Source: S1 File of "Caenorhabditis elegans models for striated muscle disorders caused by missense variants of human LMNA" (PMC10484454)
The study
The authors edit human lamin (LMNA) missense variants into the worm's single lamin gene, lmn-1, and test the strains for fertility, swimming, nuclear migration and nuclear shape.

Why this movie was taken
It is an example from the swimming assay. The caption gives the animals as wild-type L4 stage; no genotype is printed in the frames. For the assay, 8-10 animals were placed on an unspotted agar plate flooded with M9 buffer and filmed for 30 s at 30 frames per second with a smartphone on a microscope eyepiece. There is one panel and no fluorescent marker: the video was background-subtracted and binarized, so the animals are white on black. The Fiji plugin wrMTrck adds the grey text: animal number, then "b" and the number of body bends counted. A worm without text has no track label in that frame. No clock or scale bar is printed.

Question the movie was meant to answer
How do these animals move in buffer, how many body bends does each make, and how much do individuals differ?

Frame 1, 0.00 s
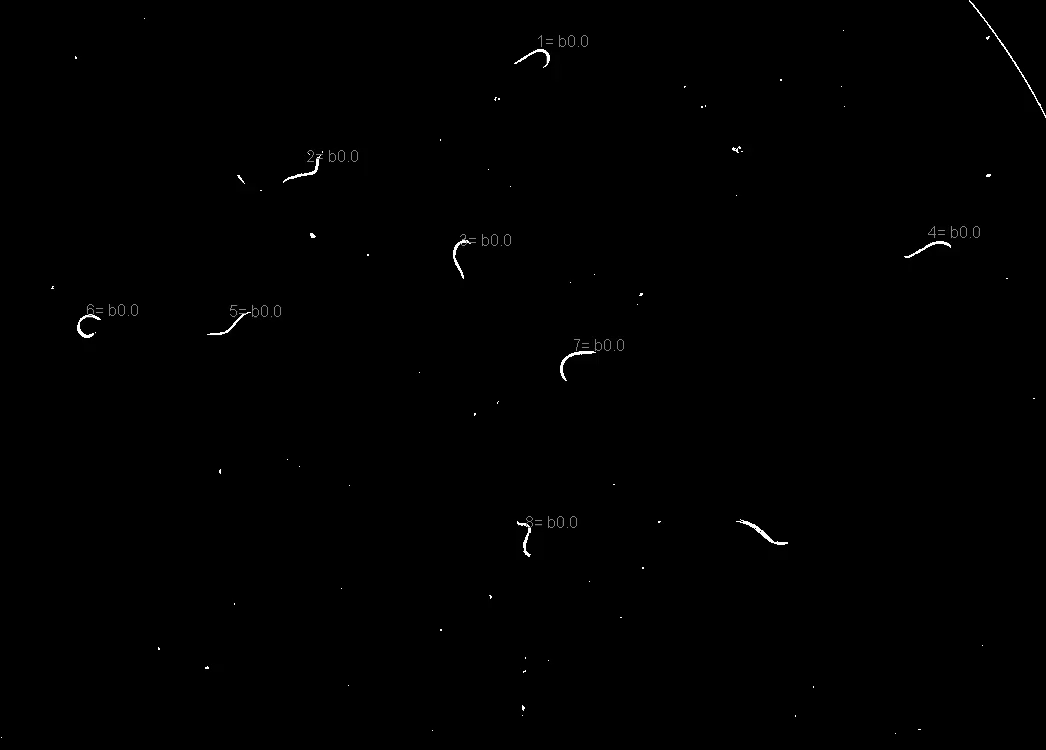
Nine L4 worms are suspended in M9, and each body is a bending machine whose output this assay counts. In C. elegans, 95 striated body-wall muscle cells run lengthwise in dorsal and ventral bands, pulling through the epidermis on an elastic cuticle held taut by internal pressure. Cholinergic motor neurons excite one side while GABAergic neurons relax the opposite side, and proprioceptive feedback helps pass the bend along the body. In low-resistance buffer, worms typically swap the short-wavelength crawl for a faster swim, with long, C-shaped bends alternating at roughly 2 Hz.

The count therefore probes nerve, muscle and cuticle together. Lamin, LMN-1, lines the nuclei of these muscle cells, so a variant that weakens muscle could lower the bend rate; these animals, wild type by the caption, should supply the baseline.

The worms are caught at different phases of bending: animals 3, 6 and 7 are curved mostly to one side, as in a swimming C, whereas 4, 5 and the unlabelled worm hold shallower, S-like curves. Their muscles are evidently not contracting in step with one another, as expected of independent swimmers. All eight labelled animals read zero because counting is just starting; one posture cannot yet reveal rate or vigour.

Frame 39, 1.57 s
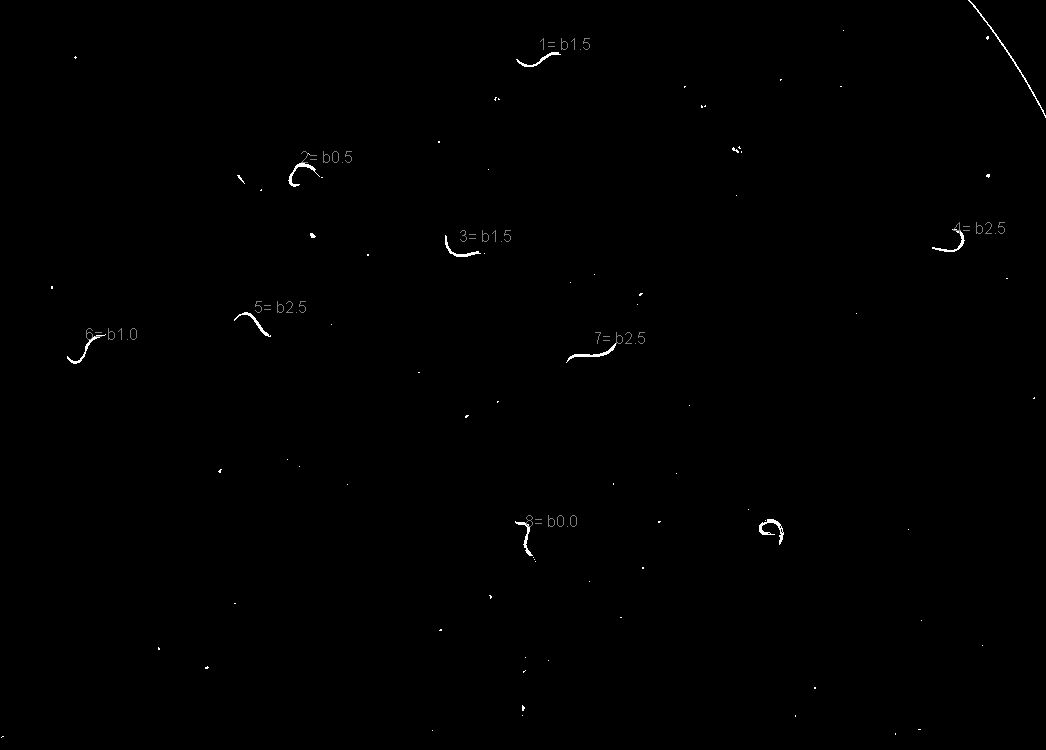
Seven of the nine worms are swimming briskly, their motor circuits rapidly switching contraction between dorsal and ventral muscle. Animal 7 shows it best: its C flips to the opposite side within about 0.25 s. Its count of 2.5, shared by 4 and 5, gives about 1.6 full cycles per second if each half-step marks a one-sided bend, close to typical swimming. Animals 1 and 3 reach 1.5. Animal 3 loses time by tightening one stroke into a closed ring at about 1.0 s, scoring nothing until it reopens, but 1.6 s is too short to rank individuals securely.

Animal 6 stalls at 1.0, pausing in one curve, curling into a ring and reopening into an S. The unlabelled worm also beats and then curls tightly; such self-contact can obscure the body axis the tracker needs, so counts may understate muscle activity.

Animal 2 bends slowly (0.5), tightening one hook rather than alternating. Animal 8 holds its kinked shape at zero, so that posture was not a swimming phase. It may be quiescent, perhaps in L4 molting lethargus, stuck or injured; the movie cannot yet distinguish these.

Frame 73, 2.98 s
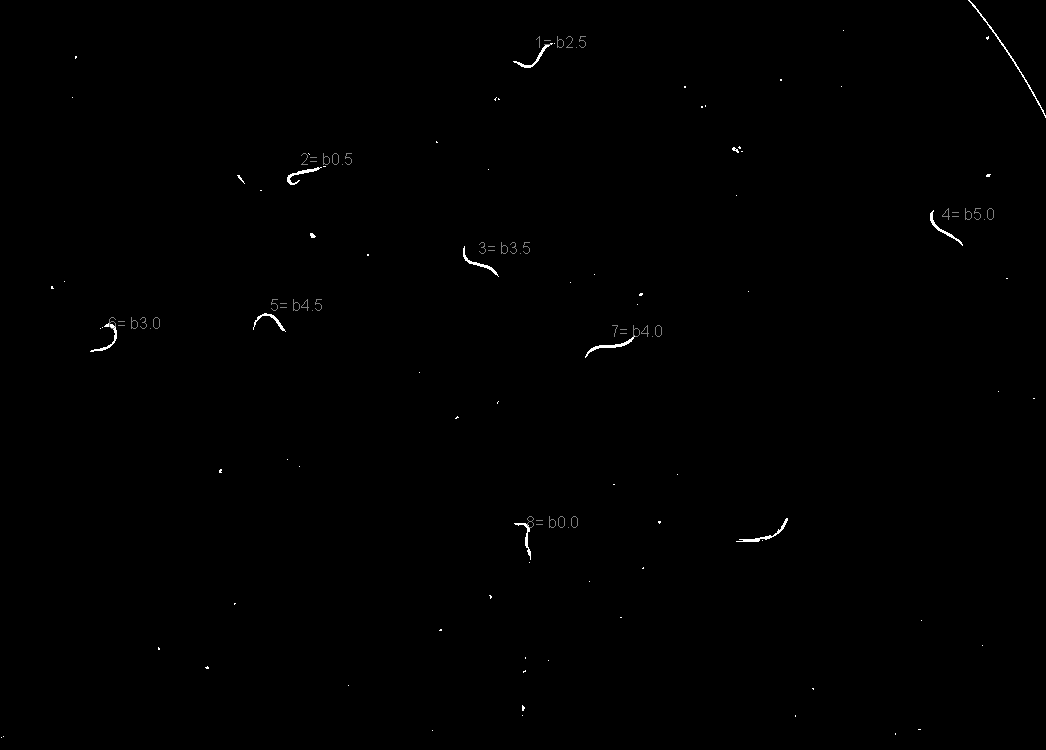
The motor circuits of six swimmers keep alternating dorsal and ventral contraction, and animal 6 has rejoined them, adding 2.0 bends, so its earlier stall was a transient pause, not weakness. Animal 7 calibrates the count: it goes from a C to the opposite C and back in about 0.7 s while gaining exactly 1.0, supporting the reading that each half-step is a one-sided bend.

Animal 4 is fastest, adding 2.5 in 1.4 s (about 1.8 per second). Animal 1 adds only 1.0 because it deepens one bend almost into a ring and reopens it over roughly half a second. Probably the switch to the opposite motor neurons was delayed, as in a turn, since a muscle that bends this deeply hardly looks weak.

The unlabelled worm uncurls and alternates shallow bends, uncounted. Animal 2 straightens most of its body while one end stays tightly hooked, so its muscle remains active without a swimming rhythm. Animal 8 keeps one end kinked but slowly straightens the other over roughly a second, so its body is not rigid, though this could be passive relaxation and the cause of its stillness is still open.

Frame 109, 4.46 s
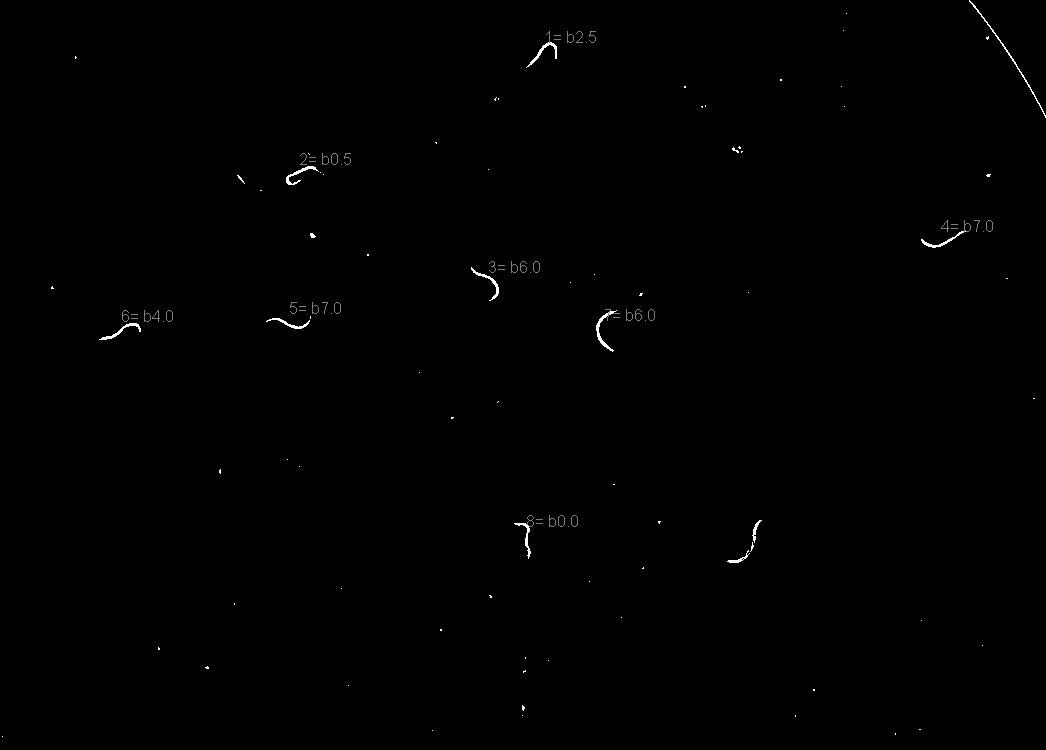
Deep turning bends, rather than weak muscle, probably account for much of the difference between swimmers here. Animal 1 tightens one bend into a ring, holds it for about half a second, then reopens on a new heading with its count unchanged at 2.5. This strengthens the earlier turn reading: one side's muscle stays contracted while the switch to the other side is probably delayed. Animal 6 curls more briefly, adding only 1.0, and also comes out reoriented. Animal 7 hooks sharply and swings its body axis well round, but then returns to regular strokes, with a full cycle again taking about 0.7 s.

Animals 3 and 5 keep alternating and gain 2.5 in 1.5 s (about 1.7 per second), so animal 5 draws level with 4 at 7.0. The unlabelled worm reverses its bend at about 2 cycles per second, yet remains uncounted. Animal 2 moves mainly its unhooked end, without rhythm, and animal 8 holds its kink.

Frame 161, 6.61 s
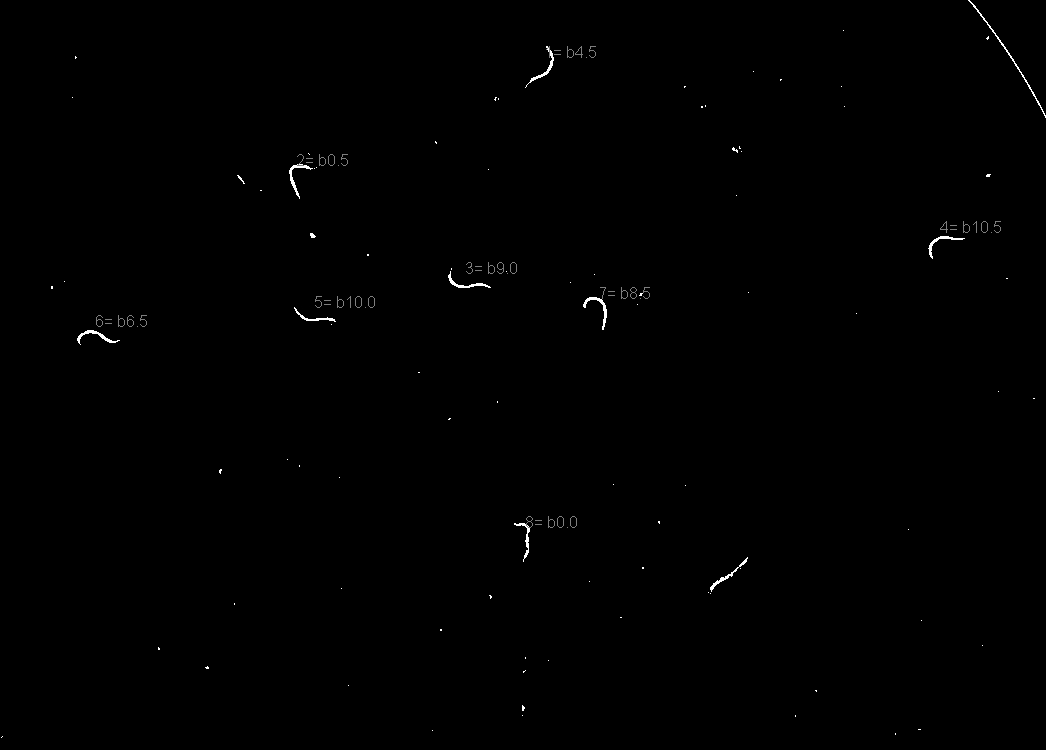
A coil again costs a swimmer bends without weakening its rhythm. Animal 3 curls one end into a ring and reopens with its count held at 6.0, then resumes full cycles of about 0.6 s (1.7 per second) and reaches 9.0. Muscle and motor neurons that resume full-speed alternation so quickly are unlikely to be fatigued; probably a turning command briefly overrode the oscillation. Animal 1 supports this too, adding 2.0 now that it has resumed beating. Animals 6 and 7 add only 2.5 each without closing into a ring, so coiling does not explain every difference.

Animal 4 leads at 10.5 (about 1.6 per second), and 5 reaches 10.0. Animal 4 travels little, so bend rate is not a measure of progress.

Animal 2 finally unfolds its long-held hook into an open L, so that bend was not rigidly fixed, but no rhythm follows. Animal 8 stays kinked at zero. The unlabelled worm still alternates; its broken silhouette may explain why it goes uncounted.

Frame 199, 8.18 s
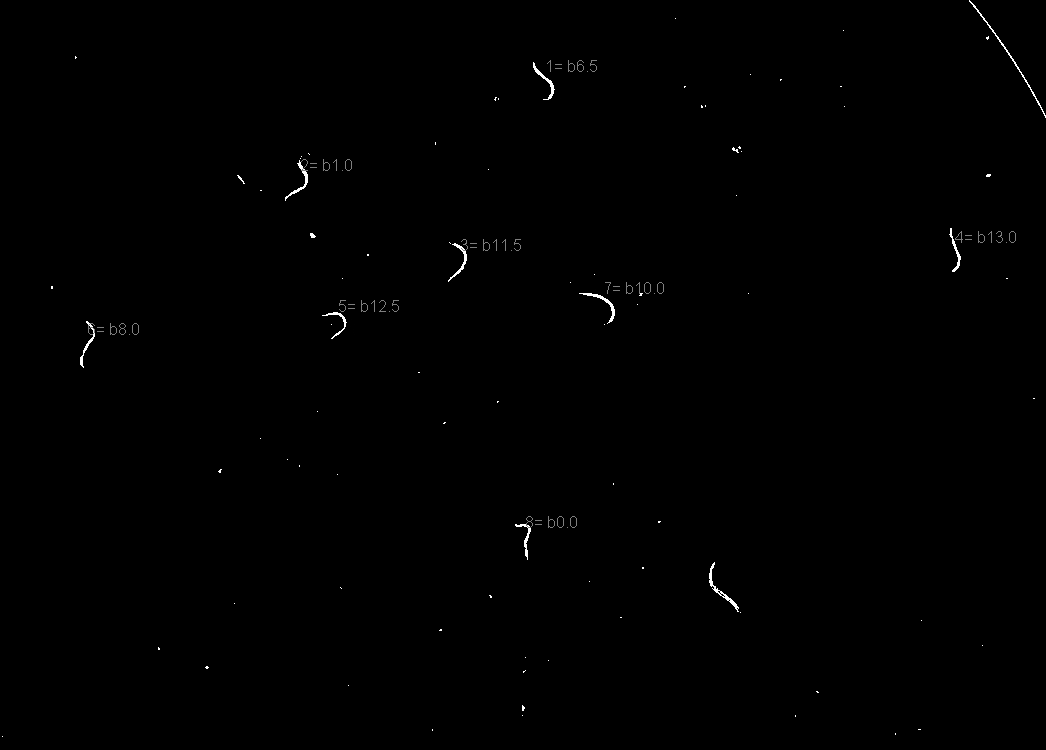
Animal 2 finally recruits the muscle on its other side: its old bend straightens, and over about a second the body curves the opposite way, earning its first half-step since early in the movie (1.0). A swimmer makes the same reversal in roughly 0.3 s. Both muscle sides can therefore shape this body, and the deficit is more likely in rhythmic drive, or in some restraint, than in one-sided paralysis. Low arousal remains only one possibility.

Animal 7 coils into a ring with its count held at 8.5, then reopens and returns to C-to-opposite-C strokes, reaching 10.0. Animal 6 curls deeply too, and both gain only 1.5. This again fits a brief turning bend interrupting an intact oscillator. Animal 1 gains only 2.0 without coiling, so beat frequency itself also varies.

Animals 3, 4 and 5 each add 2.5 (about 1.6 per second), a steady output with no sign of fatigue. The unlabelled worm still alternates at about 2 cycles per second, uncounted. Animal 8 stays kinked at zero.

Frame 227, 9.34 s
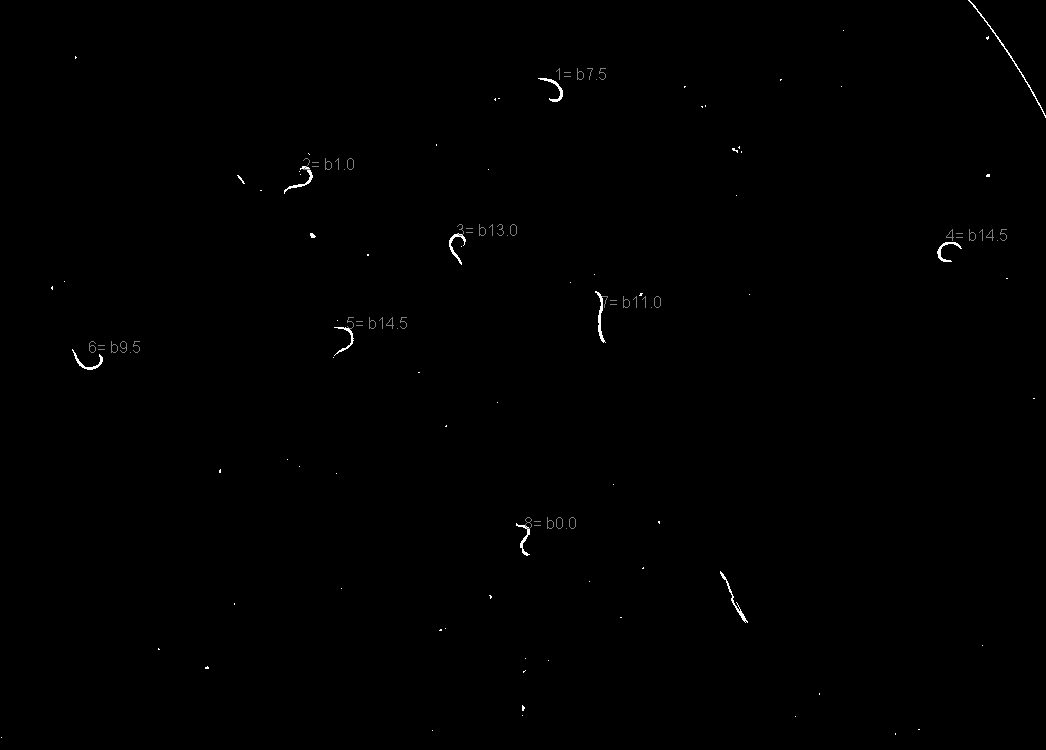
Animal 8 is now visibly using muscle: one end stays kinked while the other, straight since early in the movie, bends over about a second back into the S it held at the start. Straightening could have been relaxation, but re-forming the bend argues against rigid paralysis or death. The movement is still local, slow and uncounted. It lacks the alternating wave of swimming, so quiescence, a snag or injury all remain possible. Animal 2 likewise tightens its new bend into a hook without reversing, contraction without rhythm.

Animal 5 has the steadiest oscillator, returning to the same C about every 0.6 s and gaining exactly 2.0 over two cycles, which draws it level with 4 at 14.5. Animals 1 and 7 also alternate fully, but take nearly 1 s per cycle and gain only 1.0. Both linger in one C-shaped bend without closing a ring, so the dorsal–ventral switch itself probably varies in timing. Animal 6 curls and reopens with its body axis turned, another apparent turning bend.

The unlabelled swimmer's cycle is about 0.6 s here, only slightly slower than the earlier 2-per-second estimate.

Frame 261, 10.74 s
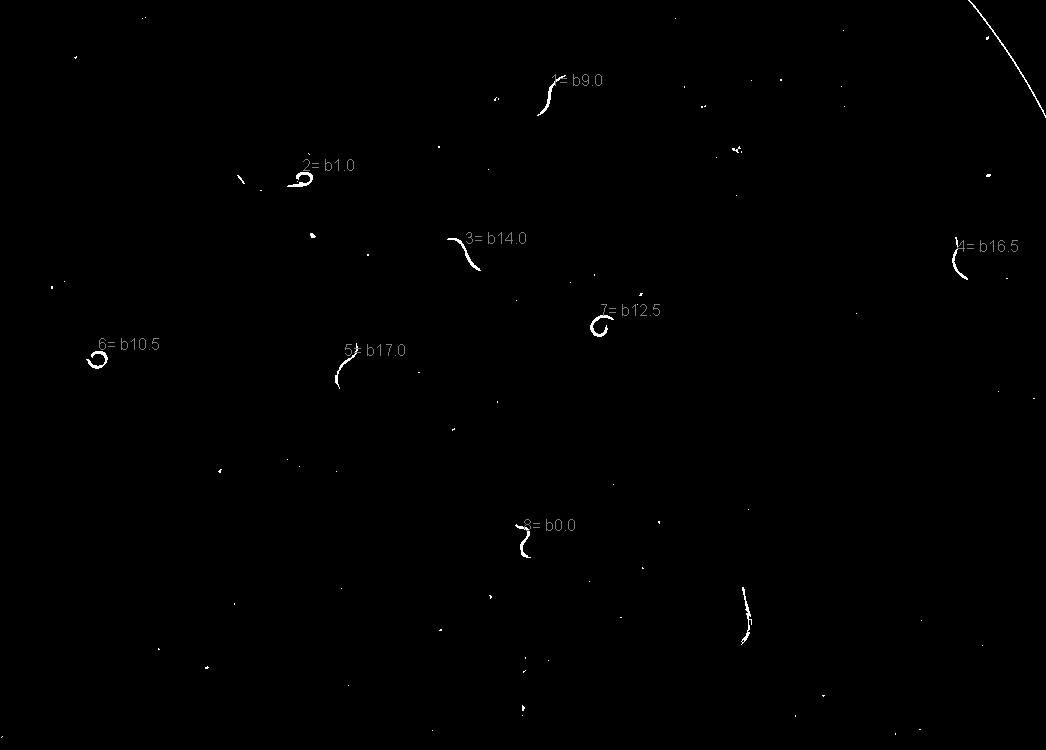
Animals 6 and 7 show how a coil forms: an ordinary swim stroke starts, but its bend keeps tightening instead of being cut short by the opposite muscle. Animal 7 reaches a C and deepens it for about 0.7 s, while animal 6 curls from a hook into a ring within about 0.5 s, and both counts stall. That supports delayed switching within the motor circuit, perhaps from a turning command. Animal 3 shows the recovery: it closes a ring, reopens with its body axis turned, then gains 1.0 in roughly 0.5 s, its rhythm intact.

Animal 5 does not coil here and gains 2.5 (about 1.8 per second), taking the lead at 17.0 over 4 at 16.5. One caution is that a weak stroke scores as much as a strong one: before its coil, animal 7 gains 1.0 within 0.25 s as it swings from a C to a barely curved counterbend and back to the C, a cycle of about 0.66 s.

Animal 2 slowly winds its hook almost into a ring, muscle active but without alternation. Animal 8 holds its S.

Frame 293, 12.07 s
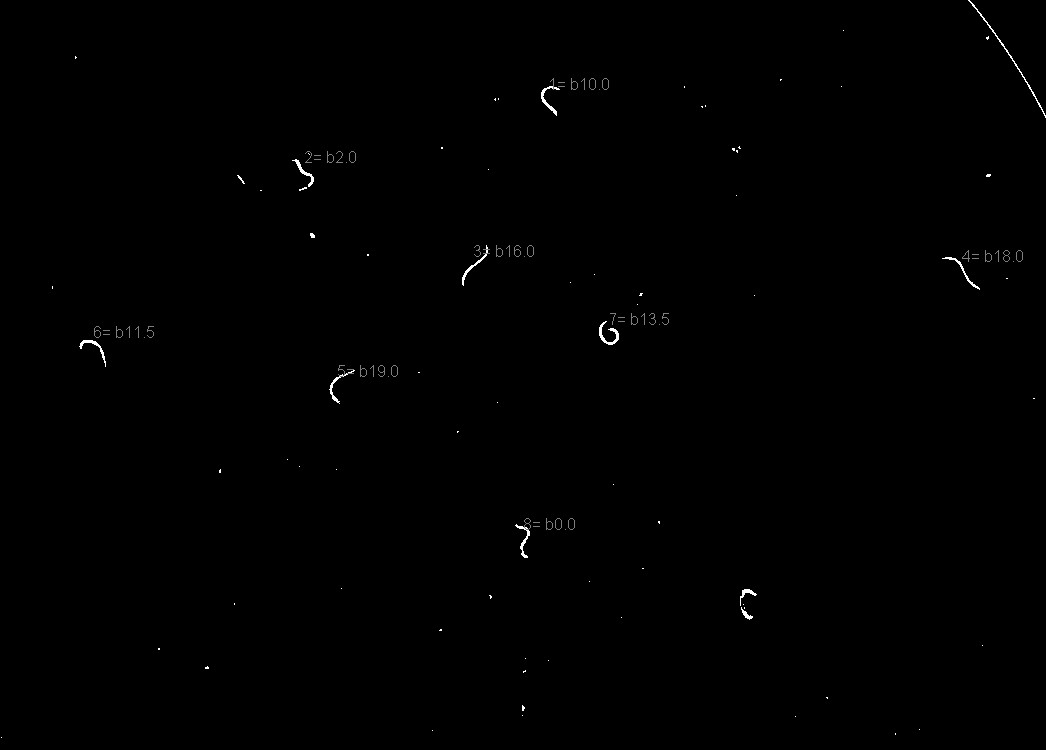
Deep one-sided bends now interrupt even animal 4, until now one of the steadiest swimmers: its stroke tightens to an almost closed ring, reopens within about 0.25 s, and it gains only 1.5. Animal 1 likewise tightens a C into a ring over about 0.45 s and reopens, gaining 1.0. Animal 7 uncoils, reverses its curve, then curls into a second ring within a second of leaving the first. Its motor circuit can evidently switch sides, but probably holds one side's command too long on some strokes.

Animals 3 and 5 each return to the same C in about 0.6 s and gain 2.0 overall; 5 leads at 19.0.

Animal 2's coil flattens to a solid streak for about 0.25 s, probably tilting out of plane, reappears as a hairpin and opens into a hook with only a shallow counterbend. It gains 1.0 without a full side-to-side reversal, the first half-step coming as the flattened body reopens. Its muscles can relax or be opposed, but this score overstates its swimming rhythm, reinforcing the earlier counting caution. Animal 8 holds its S, so its earlier movement has not grown into swimming.

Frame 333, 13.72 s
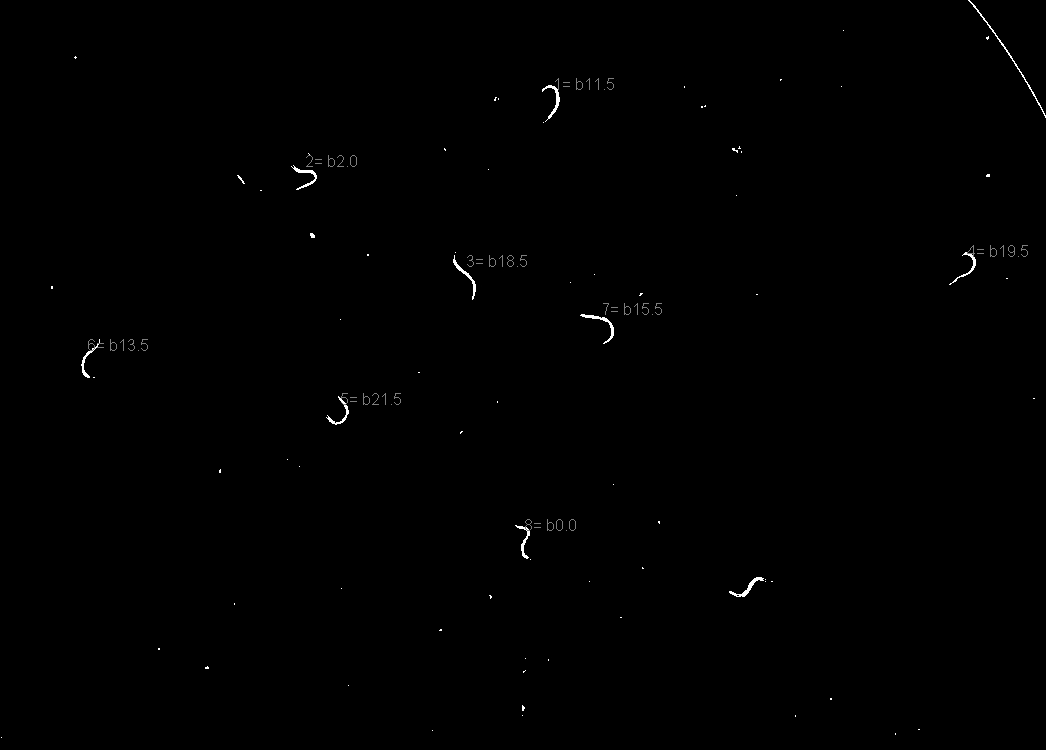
Animal 4's oscillator now pauses on one side: its stroke closes into a ring that lasts for roughly half a second, with the count held at 18.5, then reopens for a gain of only 1.5. This is its second coil in quick succession, so even a fast swimmer can enter a bout of turn-like bends. The unlabelled worm also coils, straightens within about 0.3 s, then loops again before opening into an S, so its dorsal and ventral muscle can still switch quickly between coils.

Animal 3 nearly closes a ring and reopens with its axis turned, yet gains 2.5, one half-step for each of five real reversals. Coiling therefore need not lower the count, provided the opposite muscle takes over promptly. Animal 7 leaves its ring and reverses C to opposite C in about 0.3 s, again arguing against fatigue.

Animal 5, without coiling, adds 2.5 and leads at 21.5, but its two cycles last about 0.75 and 0.6 s, so its rhythm is less clock-like than I suggested. Animal 2 slowly folds into a hairpin without reversing or scoring; animal 8 holds its S.

